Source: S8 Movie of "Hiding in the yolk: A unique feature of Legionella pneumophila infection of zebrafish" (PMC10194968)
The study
The authors inject Legionella pneumophila, a bacterium that can cause severe pneumonia in humans, into zebrafish larvae, and follow the bacteria and the larva's macrophages and neutrophils by live imaging.

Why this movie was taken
It is a detailed view of neutrophils together with bacteria. A 72 h post-fertilisation Tg(LysC::DsRed)nz50 larva (neutrophils red) received a high dose (about 10,000) of wild-type L. pneumophila strain Paris, constitutively expressing GFP (green), in the bloodstream via the caudal vein. The larva was anaesthetised and mounted laterally. Single panel; each frame is a maximum projection of a confocal z-stack (section spacing printed as 2 mm, presumably 2 µm). White circles numbered 1 to 6 are the authors' manual tracking of six neutrophils; not all need be present in every frame. Interval stated as 1 min 30 s. The caption says imaging ran from 20 min to about 16 h after injection, but 174 frames at that interval make only about 4.3 h, so the span shown is unsure. No clock or scale bar is visible in the first or last frame.

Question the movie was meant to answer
How do neutrophils and bacteria behave over time after a high-dose injection, including the neutrophils' shape, movement and fluorescence?

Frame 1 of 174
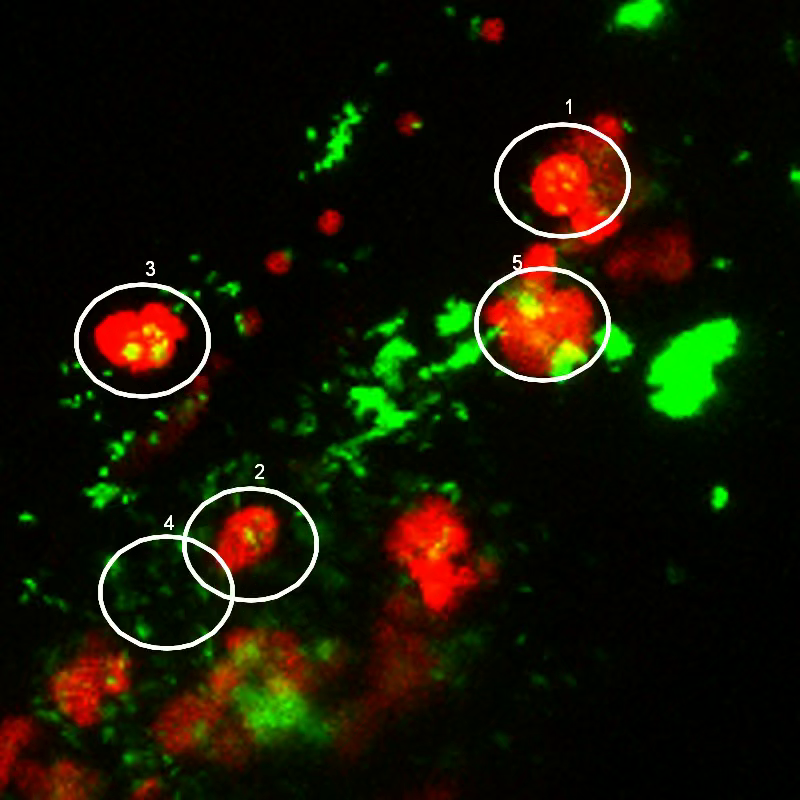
This is a contest between innate immune cells and a bacterium adapted to live inside phagocytes. DsRed, driven by the lysozyme C promoter, fills the neutrophils; constitutive GFP reports the Legionella. Macrophages and vessel walls have no marker of their own, although lysozyme C reporter lines can also label some macrophages (PMC1877083). From other work, neutrophils crawl toward microbes, engulf them and kill them with oxidants and granule enzymes, and human neutrophils restrict Legionella this way (PMC8262857), whereas in macrophages Legionella uses its Dot/Icm secretion system to turn vacuoles into replication niches. The high dose tests whether neutrophils can clear this load or are themselves damaged; a rounded shape, lost motility or fading DsRed would suggest the latter.

Neutrophils are already among abundant bacteria, which lie as scattered specks, irregular clumps and one large compact mass. That mass could be aggregated bacteria or bacteria packed inside an unseen macrophage. Neutrophils 2, 3 and 5 carry GFP spots within their DsRed outlines, and neutrophil 1 has fainter ones, so they have probably phagocytosed bacteria, although a projection cannot exclude overlap in depth. Neutrophil 2 is compact, 3 and 5 are lobed, and 1 is a round body beside dimmer DsRed material. Small DsRed spheres nearby may be neutrophil fragments, hinting at early damage. Circle 4 holds no clear neutrophil yet, and 6 is absent.

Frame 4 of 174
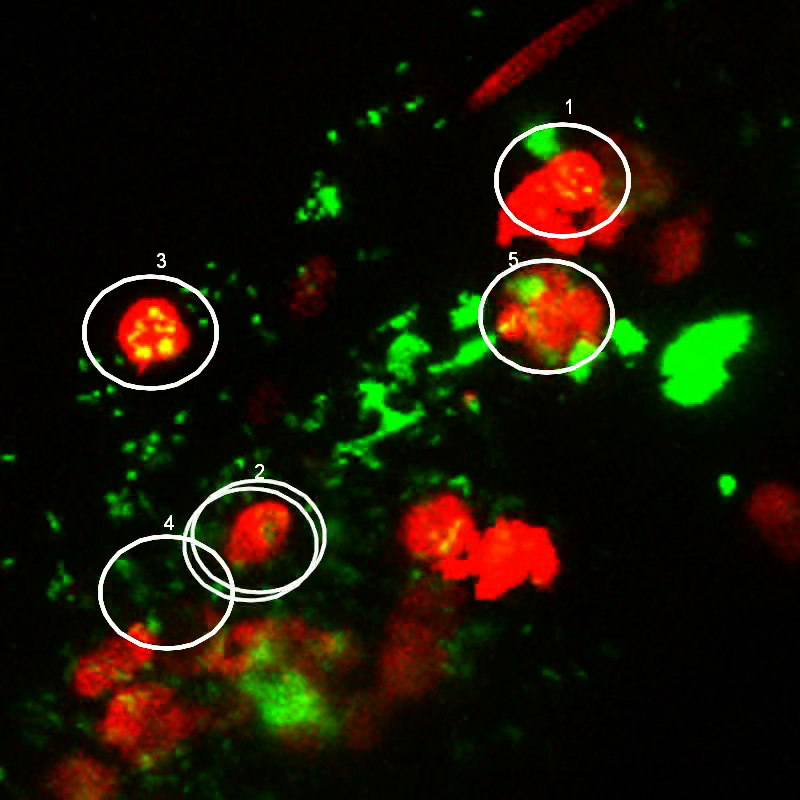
Neutrophils are still patrolling vigorously, while those already holding bacteria mostly stay put. Over about 4.5 min at the stated interval, an unnumbered neutrophil stretches out toward neutrophil 5, crosses a bacterial clump and probably joins neutrophil 1, though its identity is inferred between frames. The clump remains behind, so contact did not mean uptake. Another motile, lobed cell comes to lie against the rounded, GFP-containing neutrophil near the middle.

Neutrophil 3 retracts its lobes and becomes nearly spherical, with GFP spots spread through it. Such rounding could be loss of polarity after a heavy phagocytic load or early injury; its strong DsRed argues against membrane rupture so far. Neutrophil 2 barely moves.

A GFP mass advances stepwise to neutrophil 1's edge, perhaps carried by an unlabelled macrophage. The largest mass persists. The small DsRed spheres vanished after one frame, so they are weaker evidence of damage than I suggested; they may be a passing cell or cells in the circulation.

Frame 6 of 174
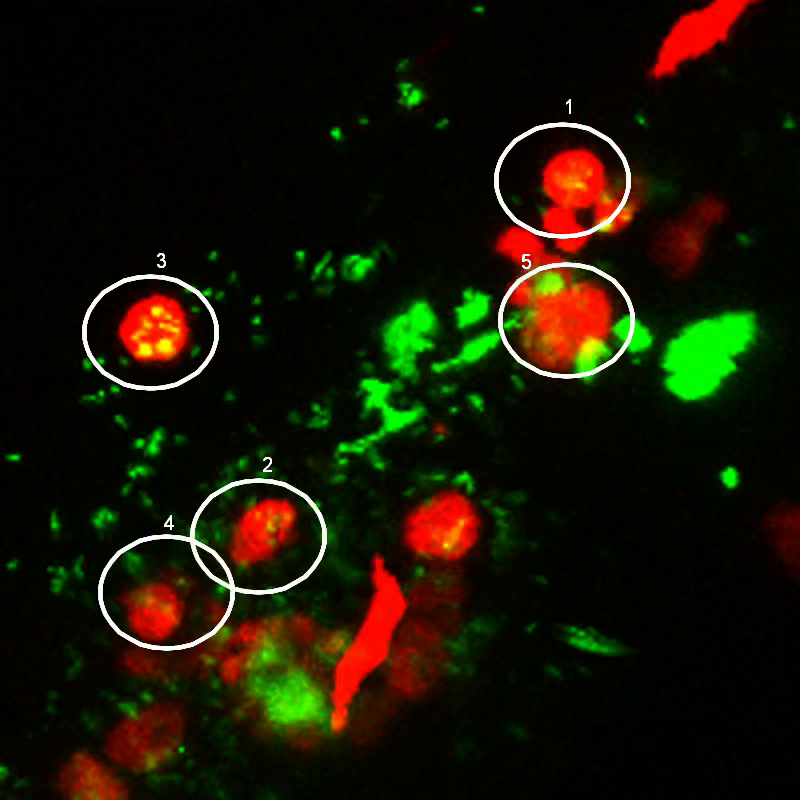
Two neutrophil behaviours are separating: cells without visible bacteria keep crawling, while bacteria-laden ones stay put. The motile neutrophil pulls away from its GFP-containing neighbour, then becomes a long spindle with a thin trailing process, heading toward the diffuse bacterial mass. This rapid repolarisation, within about 3 min, probably reflects actin-driven protrusion and rear contraction. Another elongated neutrophil leaves neutrophil 1, probably the earlier visitor, though a cell already nearby could be the source.

Neutrophil 1 is now clearly round, with several small DsRed bodies between it and neutrophil 5. They may be fragments or lobes of a cell squeezing through. The GFP mass at its edge spreads, then disappears within one interval. Neutrophil 1 does not brighten with GFP to match, so transport away is likelier than uptake or killing.

Neutrophil 4 enters its circle, probably from just below, and compacts with faint GFP inside. Neutrophil 3 stays round and strongly DsRed-positive, so its rounding persists without visible loss of contents.

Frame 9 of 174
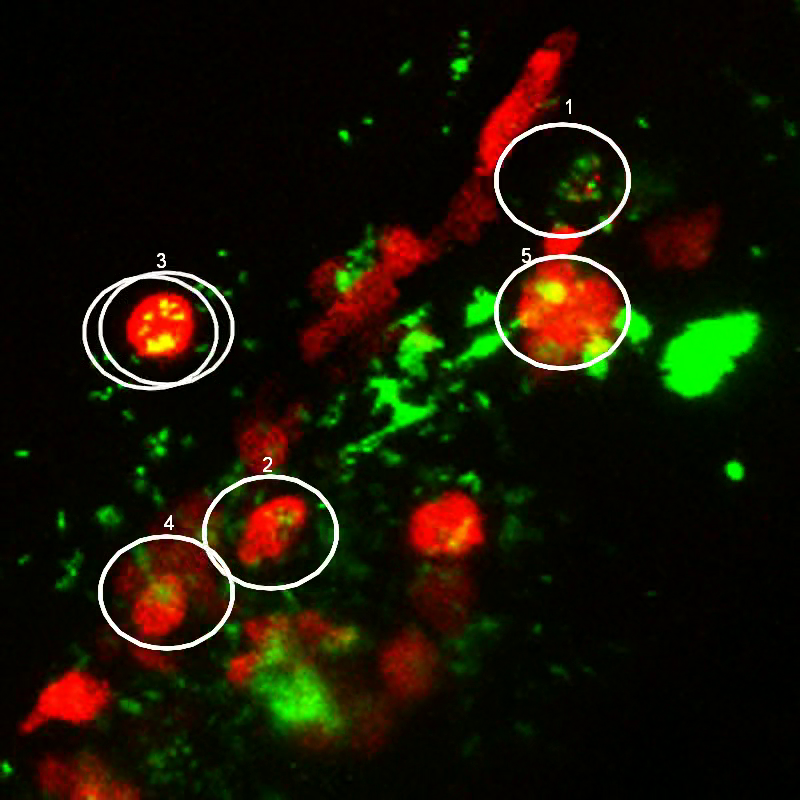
Neutrophil 1 has most likely died by lysis. It stays round and strongly DsRed-positive for two more frames, then loses nearly all its signal within one interval, about 90 s as stated. A cluster of GFP-positive bacteria and a few DsRed specks remain at its former position. Such a sudden loss fits membrane rupture and escape of cytosolic DsRed better than gradual bleaching. The remaining bacteria support the idea that it had ingested them, though GFP does not show whether they are alive. An elongated neutrophil now lies beside the site, so departure without its cargo is possible but less likely for such a stationary, rounded cell.

More neutrophils, some dim and perhaps deeper, now line up near the bacterial clumps, so recruitment or patrolling continues. The spindle-shaped neutrophil spreads broadly, then leaves view, while the diffuse bacterial mass persists. Neutrophil 3 remains round and bright, and neutrophil 5 keeps its DsRed and bacteria; neutrophil 1 shows that strong DsRed gives little warning of imminent rupture.

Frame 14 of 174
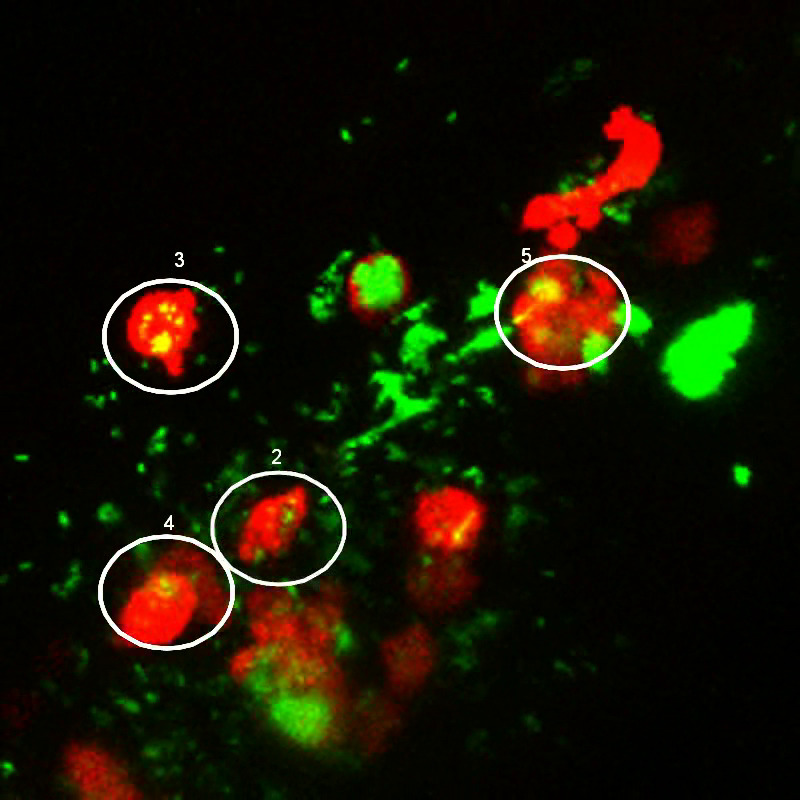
Patrolling neutrophils now revisit the site where neutrophil 1 was lost. The elongated neighbour leaves within one interval, but the GFP-positive bacteria and DsRed specks stay for several more frames, which supports lysis. Another neutrophil then enters, branches and stretches across these remains, touching the small DsRed sphere beside neutrophil 5. It may be scavenging debris and bacteria, but contact alone does not show uptake.

Neutrophil 3 stays round at first, then extends short processes while keeping its DsRed and GFP spots. If these are actin-driven protrusions rather than blebs, its rounding was reversible, which weakens my suggestion of early injury.

Beside the central clump, a small DsRed-positive cell appears, and one frame later a larger round body there is packed with GFP inside a DsRed rim. Rapid engulfment, arrival of a laden neutrophil or overlap with an infected macrophage could explain this; the adjacent clump remains, so it was not wholly consumed. Neutrophil 4's sudden enlargement probably reflects the roaming cell from just outside its circle joining or overlapping it.

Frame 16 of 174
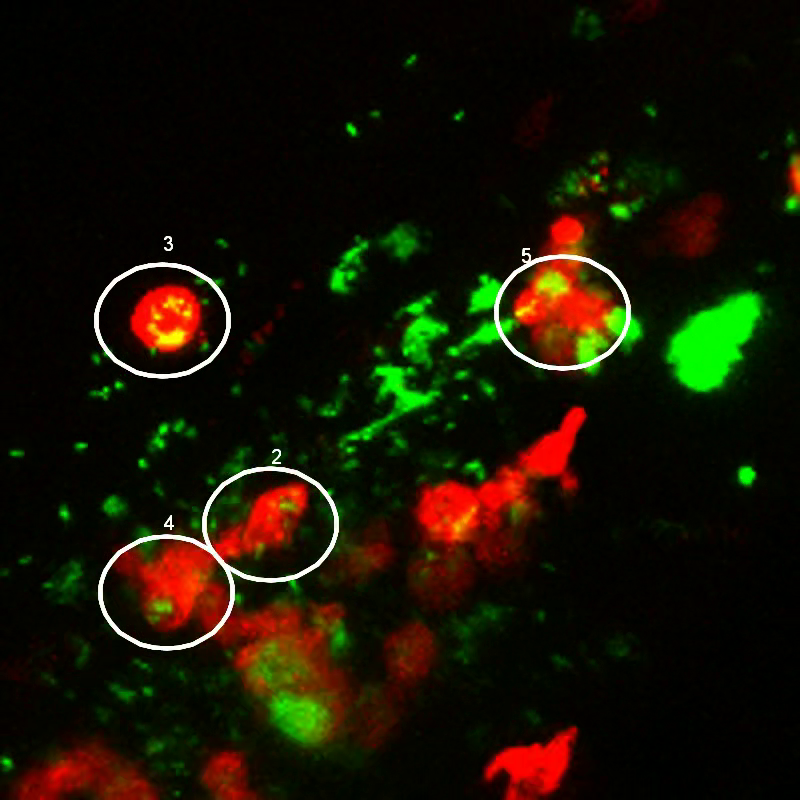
Neutrophils keep circulating among the infected cells without clearing them. The cell stretched over neutrophil 1's remains leaves within one interval, and GFP-positive bacteria with DsRed specks are still there, so its visit did not clear the debris. It is probably the cell that next protrudes from the far side of neutrophil 5, then lies elongated against the rounded central neutrophil, though identity is inferred. Neutrophil 5 keeps its GFP patches.

The body packed with GFP beside the clump loses both signals sharply in one interval; a dim DsRed ghost, then only a faint GFP patch, remains. Lysis would explain the DsRed loss, but should not by itself remove the bacteria, so the cell may instead have moved in depth or away.

Neutrophil 3 retracts its processes and is spherical again, still DsRed-bright, so my suggestion of recovery was premature. Neutrophil 4 spreads toward neutrophil 2, which remains in place, and a branched neutrophil enters below, so motility persists elsewhere.

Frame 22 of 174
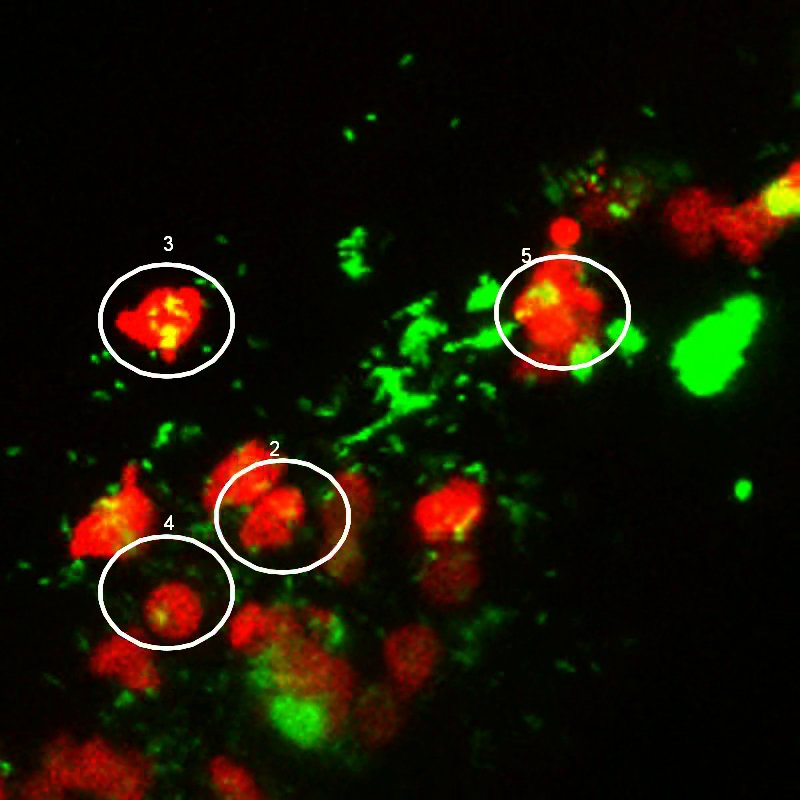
Neutrophil 4's enlargement was mostly a temporary gathering of cells. One neutrophil stretches out of the cluster, leaving a round cell with its own GFP spot; a second contact follows, then another cell draws away and settles against neutrophil 2. Neutrophil 4 remains spherical and DsRed-positive, so it is laden and stationary but not lysed.

The first departing cell offers the best evidence of uptake so far. Its leading tip reaches a bacterial clump, GFP then overlaps that tip, and one interval later it is spread through the cell body while the clump is gone from outside. This probably reflects phagocytosis followed by movement of the phagosomes, though depth overlap remains possible.

Another heavily laden DsRed-positive cell comes in at the margin near neutrophil 1's remains, with one large GFP body inside it, and at the end stretches inward to meet a dim cell there. A large load therefore does not by itself stop a cell moving.

Neutrophil 3 stays round for several frames, then sends out short processes and becomes angular, keeping its DsRed and GFP. Its rounding therefore looks repeatedly reversible, and my suggestion of early injury weakens again. Neutrophil 1's remains and the largest bacterial mass persist, so local uptake has not cleared the infection.

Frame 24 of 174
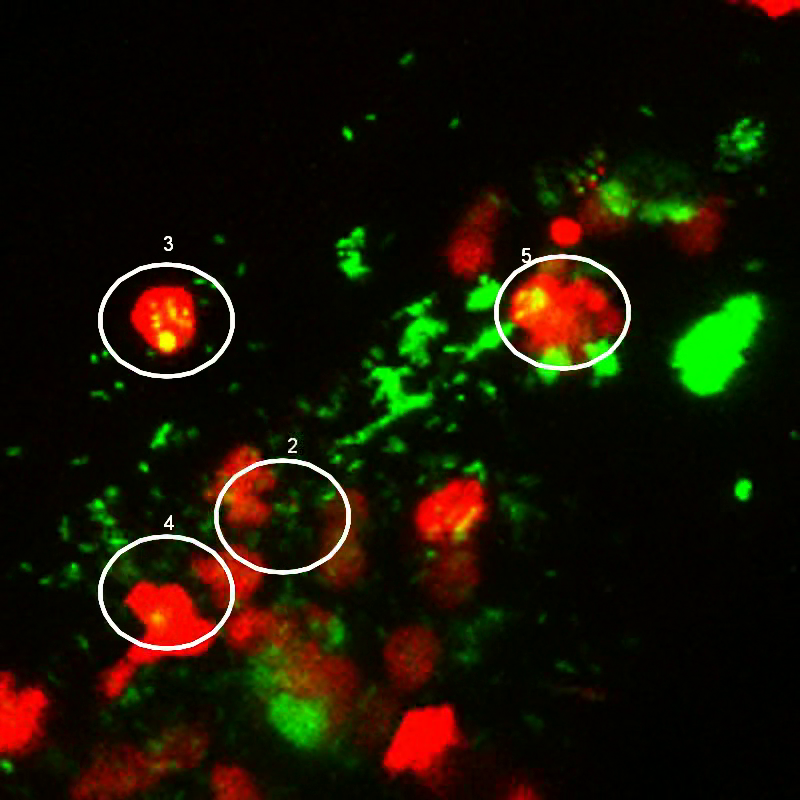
Three bacteria-laden neutrophils lose their DsRed almost together, which starts to link cargo with loss. Neutrophil 2 gives the clearest case: its DsRed falls by more than 80% within the last interval while the GFP specks at its position hardly change, which fits lysis, although a nearby body could still be its displaced form. The recently laden neutrophil drops to a dim trace one interval earlier, and GFP-positive clumps reappear in its place; rupture would release its bacteria, but it may also have crawled off, which weakens my earlier case for uptake.

The third is the cell with the large GFP body near neutrophil 1's remains. Most of its DsRed is gone within one interval, while its GFP stays as a bent mass and then spreads as a band between two dim DsRed cells. Lysis with release of cargo fits, but the changing shape also allows transfer to an unlabelled macrophage. A separate loose GFP cluster appears at the margin above it.

Neutrophil 4 stays round, then a much brighter, branched cell with a long tail occupies its place. An arriving neutrophil covering it is likelier than sudden repolarisation, as the GFP spot hardly moves. Neutrophil 3 rounds up again without losing DsRed.

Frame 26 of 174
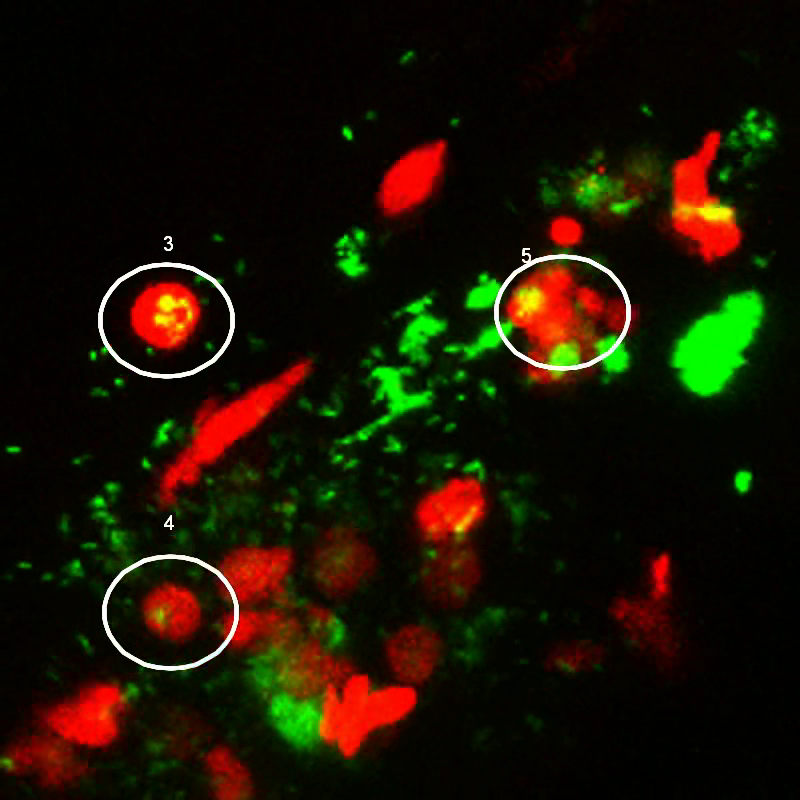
Neutrophil 4 is still intact beneath its visitors. The bright, branched cell leaves within one interval and exposes a round DsRed-positive cell with the same GFP spot, which confirms that the shape change came from an arriving neutrophil. The visitor may be the spindle now stretched toward the central bacterial clump.

Neutrophil 2 does not return, and the authors stop tracking it, which favours real loss. The dim, rounded body with mixed DsRed and GFP beside its site is not its displaced form, because that body already lay there while neutrophil 2 was intact. Lysis is therefore likelier, though crawling away is not excluded.

Crawling neutrophils keep probing bacteria. One enters and stretches past the GFP cluster above neutrophil 1's remains without clearing it, then overlaps a GFP band beside those remains. The neighbouring GFP patches rearrange, so it may be engulfing or dragging bacteria, though depth overlap is possible. Another extends lobes against the lower GFP mass, which persists.

Neutrophil 3 stays round and bright as its GFP spots shift inside it, suggesting phagosomes moving or the whole cell rotating. Neutrophil 5 remains lobed and DsRed-positive.

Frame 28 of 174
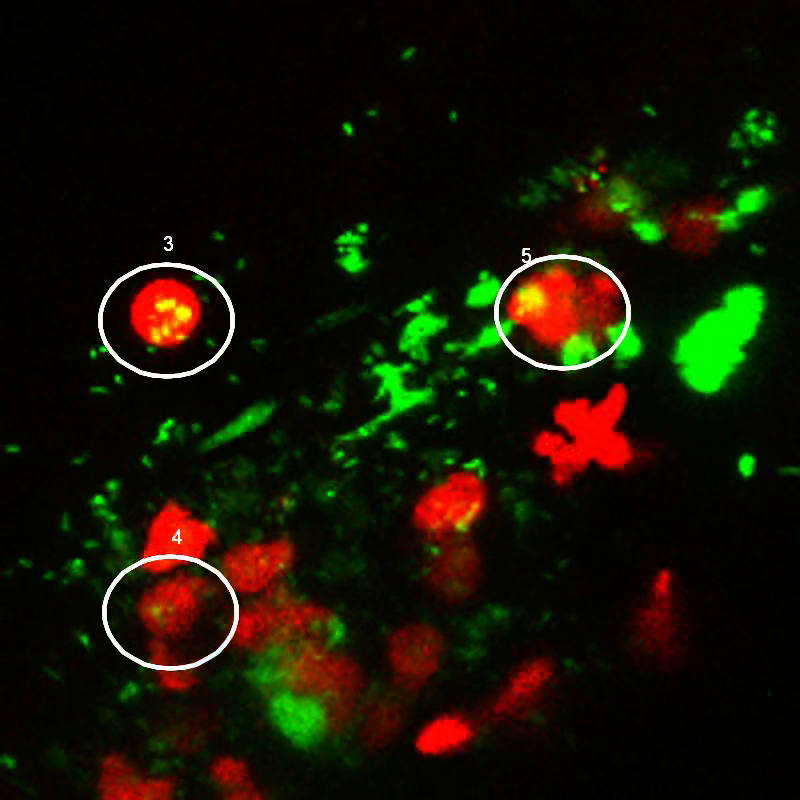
Patrolling neutrophils touch bacterial masses and move on, so contact is not becoming clearance. The neutrophil that overlapped the GFP band beside neutrophil 1's remains leaves GFP patches behind, which weakens my suggestion of uptake there. It is probably the cell that next overlaps the edge of the largest mass, then spreads into a branched form below neutrophil 5; the mass persists. The lobed cell also leaves the lower GFP mass.

Neutrophil 4 attracts or receives more visitors: one stretches in from below, then withdraws, while the former spindle shortens and settles above. Neutrophil 4 keeps its GFP spot but looks dimmer and less sharply outlined, possibly early leakage or a shift in depth.

The dim, GFP-containing cell that had lain beside neutrophil 2's site vanishes in one interval, as does the small DsRed sphere beside neutrophil 5. Lysis, fragment uptake or movement away could explain either. Neutrophil 3 stays round and bright. A GFP-filled spindle appears near the central clump, perhaps an unlabelled infected cell passing through.

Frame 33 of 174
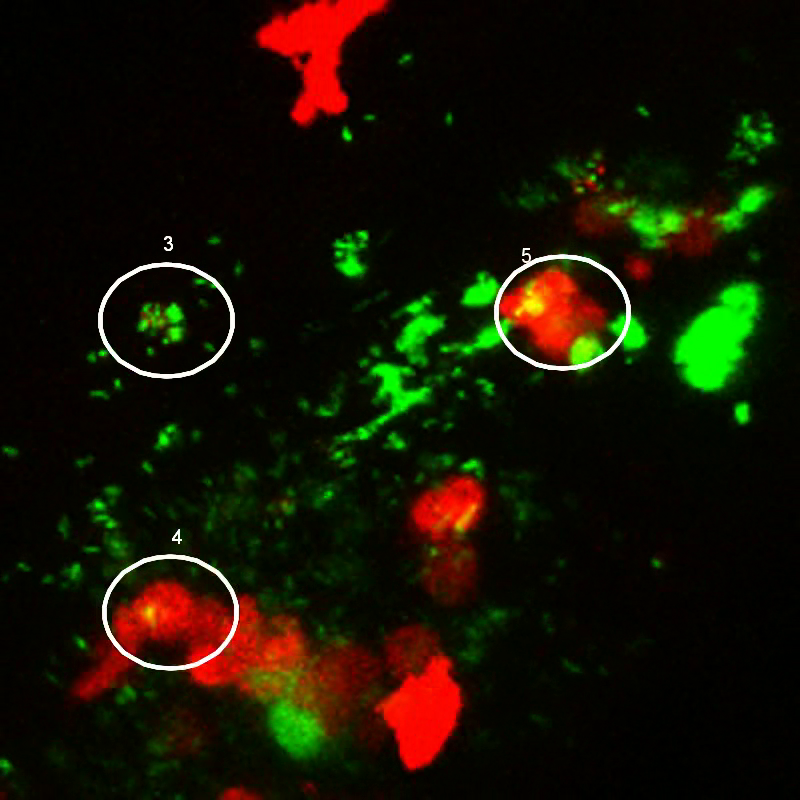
Neutrophil 3 has almost certainly lysed. It stays spherical and strongly DsRed-positive through the previous frame, then loses nearly all its DsRed within one interval. GFP-positive bacteria and a few DsRed specks remain clustered within its former outline. This repeats neutrophil 1's end, but more convincingly: neutrophil 3 is isolated, and the visitor that pressed against it about 4.5 min earlier had already crawled away intact. Sudden membrane rupture would release soluble DsRed and leave the cargo behind; the clustered bacteria confirm that it was laden, though GFP does not prove they are alive. I was too quick to discount injury: early rounding was reversible, but the last rounding preceded death.

Neutrophil 4 remains round with its GFP spot as visitors come and go, so progressive leakage looks unlikely. Another neutrophil stretches from the central clump to the lower GFP mass; GFP overlaps it, but both masses persist. A small DsRed body separates beside neutrophil 5, possibly a shed fragment.

